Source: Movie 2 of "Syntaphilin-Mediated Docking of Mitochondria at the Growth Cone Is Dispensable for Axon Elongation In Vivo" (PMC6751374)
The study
The authors film mitochondria in single retinal axons growing along the optic tract toward the optic tectum, and test what the mitochondrial anchoring protein Syntaphilin does there.

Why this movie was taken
It is part of the basic description of wild-type axons. Embryos about 50-55 h old, anaesthetised, with the contralateral eye removed. Labelling is mosaic, so neighbouring axons can also be in view. Left panel: mitochondria (mitoEGFP, green) with the axon and growth cone (red: TagRFP on the plasma membrane and on actin filaments through Lifeact). Right panel: mitoEGFP alone, in white. Each frame is a maximal projection of a confocal stack (1 µm steps), lateral view, anterior to the left, one frame per minute for 48 min. Clock in hours:minutes. Scale bar probably 5 µm.

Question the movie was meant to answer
How are mitochondria distributed in the distal axon and growth cone over time, and how does this relate to what the growth cone does?

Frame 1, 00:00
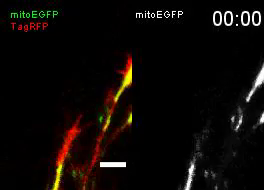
Retinal ganglion cell axons are growing along the optic tract toward the tectum, each led by a growth cone that steers and pulls. In growth cones generally, actin filaments fill the peripheral lamella and filopodia, while microtubules bundle in the shaft and end mostly in the central domain. Mitochondria travel on those microtubules by kinesin and dynein and can dock, so they tend to stop where the microtubule array thins out, supplying ATP and buffering calcium nearby. The movie asks how far forward they sit, and whether that changes as the growth cone advances, pauses or changes shape.

At the start, the axon whose whole tip is in view has an elongated growth cone, roughly 10 µm long if the bar is 5 µm, rich in membrane and actin label and tapering to a thin leading process, probably a filopodium. Its mitochondria form a dense column in the distal shaft that ends abruptly at the growth cone's base; only faint mitoEGFP signal reaches farther, perhaps a few small or out-of-focus organelles. A neighbouring axon carries separate mitochondria along its shaft and a large accumulation in a widened region, with actin-rich protrusions beyond it, but it is cut off by the field edge. One frame cannot show whether any of these mitochondria are moving or docked.

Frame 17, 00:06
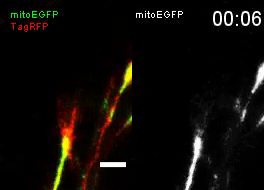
The growth cone switches from a narrow, pointed form to a broader one while its mitochondria move into it. By 00:03 its tip has splayed into several faint protrusions, and by 00:06 one stronger protrusion stands out. The mitochondrial column enters between 00:00 and 00:04, gaining 5–6 µm if the bar is 5 µm, with its fastest step in the last of those minutes; it then holds near there with a thickened end. During that entry the growth cone's front gains only about 1 µm, so the column catches up inside an almost stationary growth cone. The front adds about 2 µm more by 00:06, after the column has stopped. Mitochondria now fill the rear half, while the protrusions stay almost free of mitoEGFP. The growth cone base is therefore not a fixed barrier.

Probably microtubules have pushed into the central domain, carrying or admitting mitochondria, as in the engorgement step described in cultured growth cones; microtubules are unlabelled here. The distal part widens gradually over the same minutes, so broadening and entry overlap and their order cannot be settled.

In the neighbouring axon, shaft mitochondria regroup between frames, so at least some are mobile.

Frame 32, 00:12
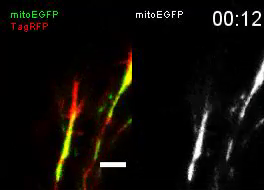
The growth cone commits to one protrusion and advances about 5 µm, with its mitochondria following. The strong protrusion lengthens and thickens first, mostly by 00:09, while the side protrusions weaken. The mitochondrial front moves mainly between 00:08 and 00:12, so the actin-rich zone ahead of it lengthens, then shrinks back to about 6 µm. Neighbouring axons show no matching shift, so this is not sample drift. The former broad body narrows into a shaft-like segment, which fits consolidation behind a new leading domain, probably as microtubules invade the chosen protrusion.

The mitochondria advance largely as a group: a gap opens behind the front cluster at 00:07–00:08 and closes by 00:09, then the column's rear end comes into view, leaving little mitoEGFP in the shaft behind. Motor transport or forward movement of the microtubule array could do this. Faint mitoEGFP ahead of the column may be small mitochondria or bleed-through.

In the neighbouring axon, an elongated mitochondrion appears in the rear shaft by 00:12, its direction of travel unresolved.

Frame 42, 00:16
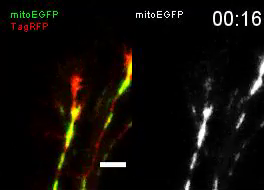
The growth cone nearly pauses and rebuilds its front, while its mitochondria first close up on it and then redistribute behind it. The leading process gains only about 1–1.5 µm, but by 00:15 its tip has broadened into an actin- and membrane-rich terminal with short protrusions; a long, thin filopodium seen at 00:13–00:14 is gone.

The mitochondrial front moves up about 1 µm by 00:13, while the leading process is still, so the gap narrows to roughly 5 µm. The front then holds its place, and the gap reopens to about 6 µm as the new terminal forms. The main cluster's rear edge draws forward by 00:14, then a rounded cluster forms at the base of the leading process at 00:15. Mitochondria thus bunch rather than follow the new terminal, perhaps where the microtubule array thins or where they dock. The faint distal mitoEGFP tracks the TagRFP-bright tip, so bleed-through remains possible.

Separate mitochondria now occupy the previously sparse shaft behind, through arrival or separation from the column.

In the neighbouring axon, one mitochondrion stays put from 00:14 to 00:16 while another probably moves back toward the cell body after 00:15, though one-minute sampling leaves its identity uncertain.

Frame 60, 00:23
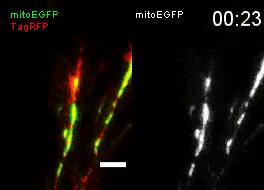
A mitochondrion now enters the growth cone's actin-rich terminal, while most of the column stays behind. The terminal enlarges first, mainly by 00:17–00:18. A narrow mitochondrial extension then reaches forward from the column at 00:18, and a compact, bright organelle sits at the terminal's base by 00:19. After a dimmer, slightly more rearward appearance at 00:20, it lies about 1 µm deeper by 00:21 and then slips back only a fraction of a micrometre by 00:23. The terminal itself stops advancing over 00:18–00:22, so the organelle catches up with a stalled front. The column's front gains less than 1 µm, leaving a gap. This looks like transport of one mitochondrion, or a small group, that detached from the column, probably along a few microtubules entering the terminal. The slender process ahead extends by 00:23 without clear mitoEGFP. This signal is too compact to be just bleed-through, though the earlier faint haze remains ambiguous.

Farther back, a mitochondrion bulges sideways from the column at 00:22–00:23, where an actin-rich side protrusion had persisted; the protrusion itself has now faded.

In the neighbouring axon, shaft mitochondria join and separate, and its large accumulation thins into an elongated array.

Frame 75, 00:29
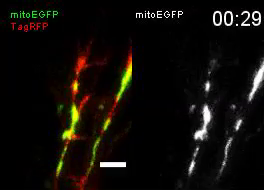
The growth cone shifts its actin-rich terminal forward along the slender process it had already extended, leaving the advance mitochondrion behind. The process thickens at 00:24–00:25, and a distinct terminal forms by 00:26, about 4 µm ahead of the old one. A thin filopodium reaches farther at 00:27 and shortens again by 00:29, so the farthest tip gains little and this is mostly redistribution of membrane and actin. The old terminal briefly puts out side filopodia, then shrinks around its mitochondrion into a varicosity-like swelling with a thin neck ahead. That mitochondrion slips back about 1 µm between 00:24 and 00:26, to near where it first stopped in the old terminal, then holds. It is probably loosely docked or lacking suitable track ahead. The column reaches toward it at 00:25–00:27, then draws back and shortens, so not every forward excursion is kept.

The sideways mitochondrion hooks at 00:24–00:25 and rounds into a clump by 00:29. Side protrusions without clear mitoEGFP arise beside this clump and the column's front; nearby ATP supply could help sustain them, but proximity is not proof.

In the neighbouring axon, the rear mitochondrion lengthens toward the cell body, while the large array condenses.

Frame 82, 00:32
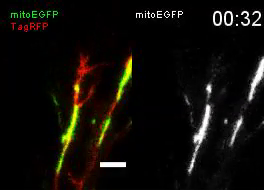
The growth cone stalls and its front partly withdraws, while the mitochondria behind it straighten along the shaft. The farthest process pulls back about 2 µm by 00:32, and the compact terminal thins into a splayed front with a longer side filopodium. The column's front and the advance mitochondrion stay almost in place, so this is local retraction of membrane and actin. The neck ahead of that mitochondrion thickens, but no clear mitoEGFP enters it.

By 00:31 the clump draws largely back in line and the gap behind it closes, forming one continuous column. Organelles may have aligned on straighter microtubule tracks; fusion cannot be told from close packing at this resolution. The side protrusion beside the clump fades, whereas the one at the column's front lengthens and curves, so nearby mitochondria do not guarantee persistence.

In the neighbouring axon, the rear mitochondrion leaves its stretch of shaft between 00:30 and 00:31 as the one ahead lengthens rearward. It probably moved forward and joined or overlapped it, though exit toward the cell body remains possible.

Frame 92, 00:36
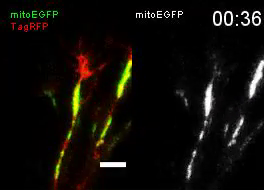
The main mitochondrial mass moves up to the base of the growth cone's terminal, while the growth cone rebuilds its front in place. The column reaches the advance mitochondrion by 00:34, then gathers around it into a compact, spindle-shaped cluster by 00:35–00:36. Its front edge has gained roughly 4 µm, but only up to where that mitochondrion already sat, so the foremost position hardly changes. The advance mitochondrion thus marked where the others would later stop, perhaps a docking site or the end of usable microtubule track.

The former clump empties and small, separate mitochondria remain along the shaft. The column's ready division favours close packing over lasting fusion, although fission is possible.

The splayed front condenses into an actin-rich terminal with short filopodia, clearest at 00:36, while the curved side protrusion is largely lost. Faint mitoEGFP ahead mirrors the terminal's outline at 00:35, favouring bleed-through.

In the neighbouring axon, a mitochondrion separates rearward from the large array at 00:33 and apparently rejoins by 00:35.

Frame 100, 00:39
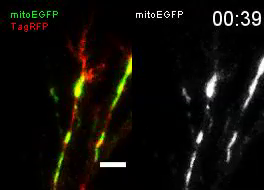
The growth cone resumes extension, and its main mitochondrial cluster moves into the base of the terminal. The cluster's front gains about 2 µm by 00:37 and then roughly holds. Its rear draws up by 00:38, leaving a compact mass against the actin-rich base. This stretch-then-gather sequence fits motors pulling the organelles forward along newly available track until they bunch where it thins, though tension or microtubule sliding could contribute.

The terminal loosens and its front advances about 1–2 µm in that same minute, to 00:37. A slender process then shoots ahead, reaching about 5 µm beyond the 00:36 terminal by 00:38 and drawing back about 1 µm by 00:39, while side protrusions persist near the cluster. Entry and the start of extension thus coincide at this sampling, and most of the extension follows once the cluster has stopped. This recalls 00:01–00:04, when the column also moved in before the front advanced. No clear mitochondrion enters the process, so its growth does not require one inside.

The shaft just behind is left sparse. Farther back, one mitochondrion bends and compacts, while another shortens by 00:38 and re-extends.

In the neighbouring axon, a mitochondrion shifts about 3 µm toward the cell body between 00:38 and 00:39, consistent with retrograde transport, as the large array elongates rearward.

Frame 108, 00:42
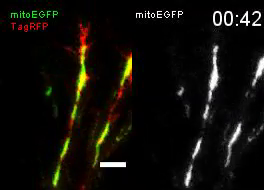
The growth cone now brings mitochondria into the slender process it had already sent out, turning it into a thicker leading segment. The main cluster stretches forward as a thin extension, whose front gains 5–6 µm, mostly by 00:41 and slowing by 00:42. Here extension clearly came first and mitochondria second, by two to three minutes. Microtubules have probably invaded the process and provided track, though they are unlabelled. The mitoEGFP is too bright and continuous to be bleed-through.

The finest tip reaches farther at 00:41, then pulls back by 00:42 as the front thickens and splays. The mitochondria keep their gain over this minute, leaving only about 4 µm ahead of them, so filopodial retraction does not draw them back. The side protrusion by the cluster shrinks despite that large supply.

Behind the cluster, mitochondria reappear in the sparse shaft from 00:40 and largely fill it by 00:42, probably by moving up from farther back.

In the neighbouring axon, the large array's rear shortens as an elongated mitochondrion spans the shaft at 00:40, then shifts toward the cell body by 00:41, suggesting retrograde transfer.

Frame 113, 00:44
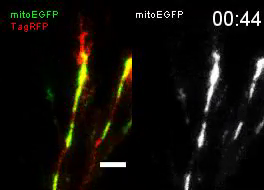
The growth cone pauses and reorganises its front, and its mitochondria gather instead of following. The splayed terminal pulls back about 1–1.5 µm by 00:43. By 00:44 membrane and actin have thickened around the mitochondrial front, with a narrower process and a faint, probably filopodial extension ahead. The mitochondria barely move during that first withdrawal, then their front drops back about 1 µm by 00:44 as the thin extension rounds into a knob against the main mass. The mass itself edges forward, so this is compaction, not drift. Local microtubule withdrawal or retrograde motor pull could explain the drop.

Behind, separate organelles close up into one continuous tail by 00:43. Farther back, one mitochondrion compacts, then extends forward by 00:44, while the next shifts rearward.

In the neighbouring axon, the elongated mitochondrion advances and straightens at 00:43, then shortens as the large array lengthens rearward, suggesting forward transfer, though fission and other identities remain possible.

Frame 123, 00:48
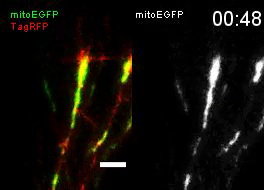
The growth cone withdraws its leading segment onto its mitochondria, then probes sideways. The membrane- and actin-rich terminal falls back about 3 µm, mostly by 00:45, while the mitochondrial front loses less than 1 µm and then holds. Only about 1–2 µm of actin-rich terminal now covers that front, with a faint filopodium ahead. Loss of adhesion or actin contraction could explain this, with the mitochondria staying on more stable microtubules. Lateral filopodia lengthen at the terminal by 00:47–00:48, perhaps a search for a new direction.

Behind, the separate mitochondrion bends, stretches forward at 00:46 and largely joins the column by 00:47, consistent with anterograde transport; the column's rear then extends back. An actin-rich swelling remains where that mitochondrion had been, and another side process grows beside the column, so protrusion does not track mitochondrial supply simply.

In the neighbouring axon, a fragment leaves the large array's rear at 00:45 and probably joins the shaft mitochondrion, which shifts rearward by 00:46.

Over the movie, the actin-rich front and the mitochondria advance in turns: the front extends and opens a gap, and the mitochondria usually close it within a few minutes, often while the front pauses.

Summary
The retinal axon extends by pushing out an actin- and membrane-rich front, then consolidating part of it into shaft. Its mitochondria gather behind that front, probably on unlabelled microtubules, and advance in turn with it. First they entered the growth cone's rear while its front barely moved (00:00–00:04). The growth cone committed to one protrusion (00:05–00:11), with the mitochondria following (00:08–00:13). At 00:18–00:21 one mitochondrion, or a small group, went ahead into a terminal that had stopped advancing, then slipped back about 1 µm by 00:26. The front shifted beyond it (00:24–00:26), then splayed and partly withdrew (00:32). The main mass reached that advance mitochondrion by 00:34–00:36 and entered the terminal's base at 00:37, as the front began a new extension that peaked at 00:38. Mitochondria filled the new process by 00:41–00:42. The terminal then fell back onto them (00:43–00:45) and grew lateral filopodia (00:47–00:48). If the bar is 5 µm, the mitochondrial front gained about 20 µm and the compact actin-rich terminal about 14–15 µm net, so the gap between them shrank from about 8 to 1–2 µm. The neighbouring axon's mitochondria moved both ways.

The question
The movie answers this partly. Distribution is fairly clear: mitochondria concentrate in the distal shaft and the growth cone's base or centre, and the bright clusters stay out of filopodia (00:00, 00:16, 00:32, 00:39, 00:48). The bright front is usually several micrometres behind the actin-rich front, but only 1–2 µm behind it at 00:21–00:22 and at the end. The two fronts alternate. At 00:04–00:11 the actin-rich front gained about 8 µm and the mitochondria about 1 µm; at 00:18–00:21 the mitochondria gained about 4 µm while the front slipped back. Over the whole movie the mitochondrial front tends to follow the actin-rich front by 2–3 minutes at most settings of the measurement. The catch-ups at 00:00–00:04 and 00:36–00:37 also came before, or with the start of, the next extension, so either could help prepare for it. Mitochondria bunch when the front pauses or reorganises (00:15, 00:44). Timing in one growth cone cannot show cause, and minute sampling, bleed-through and unlabelled microtubules limit the tracking. The faint mitoEGFP ahead of the clusters mostly keeps a steady ratio to TagRFP, which favours bleed-through, although it rises somewhat at 00:08–00:09.

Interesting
1. The advance mitochondrion stayed within about 2–3 µm from 00:19 to 00:33, and the main mass gathered there (00:34–00:36) before moving past at 00:37. This could mark a temporary docking site or the end of usable track. The long stay is well supported, the reason is not. Image microtubules with faster mitochondrial tracking, and compare axons lacking Syntaphilin.

2. The mitochondria advanced in bursts, about 4 µm within one to three minutes. In cultured chick sensory neurons, docked mitochondria drift forward with the microtubule array at about 18 µm/h on average (PMC5544698), far slower. Motor transport is therefore the likelier source of the bursts, while bulk flow could still add to the net advance. Confidence is moderate, as living zebrafish axons may differ. Photomark microtubules and film the mitochondria every few seconds.

3. The terminal withdrew (00:43–00:45) while mitochondria lost little ground. They may sit on microtubules that resist actin-driven retraction. I am moderately sure of the difference, but the mechanism is a guess. Co-image microtubules and actin, and perturb each locally.

4. Side protrusions arose beside mitochondria (by 00:29), yet one shrank beside the large cluster (by 00:42), and others grew at 00:47–00:48. Mitochondria may favour initiation without ensuring survival. Confidence in a link is low. Compare protrusion birth and lifetime with mitochondrial distance across many axons, add ATP and calcium sensors, and damage single mitochondria with light.

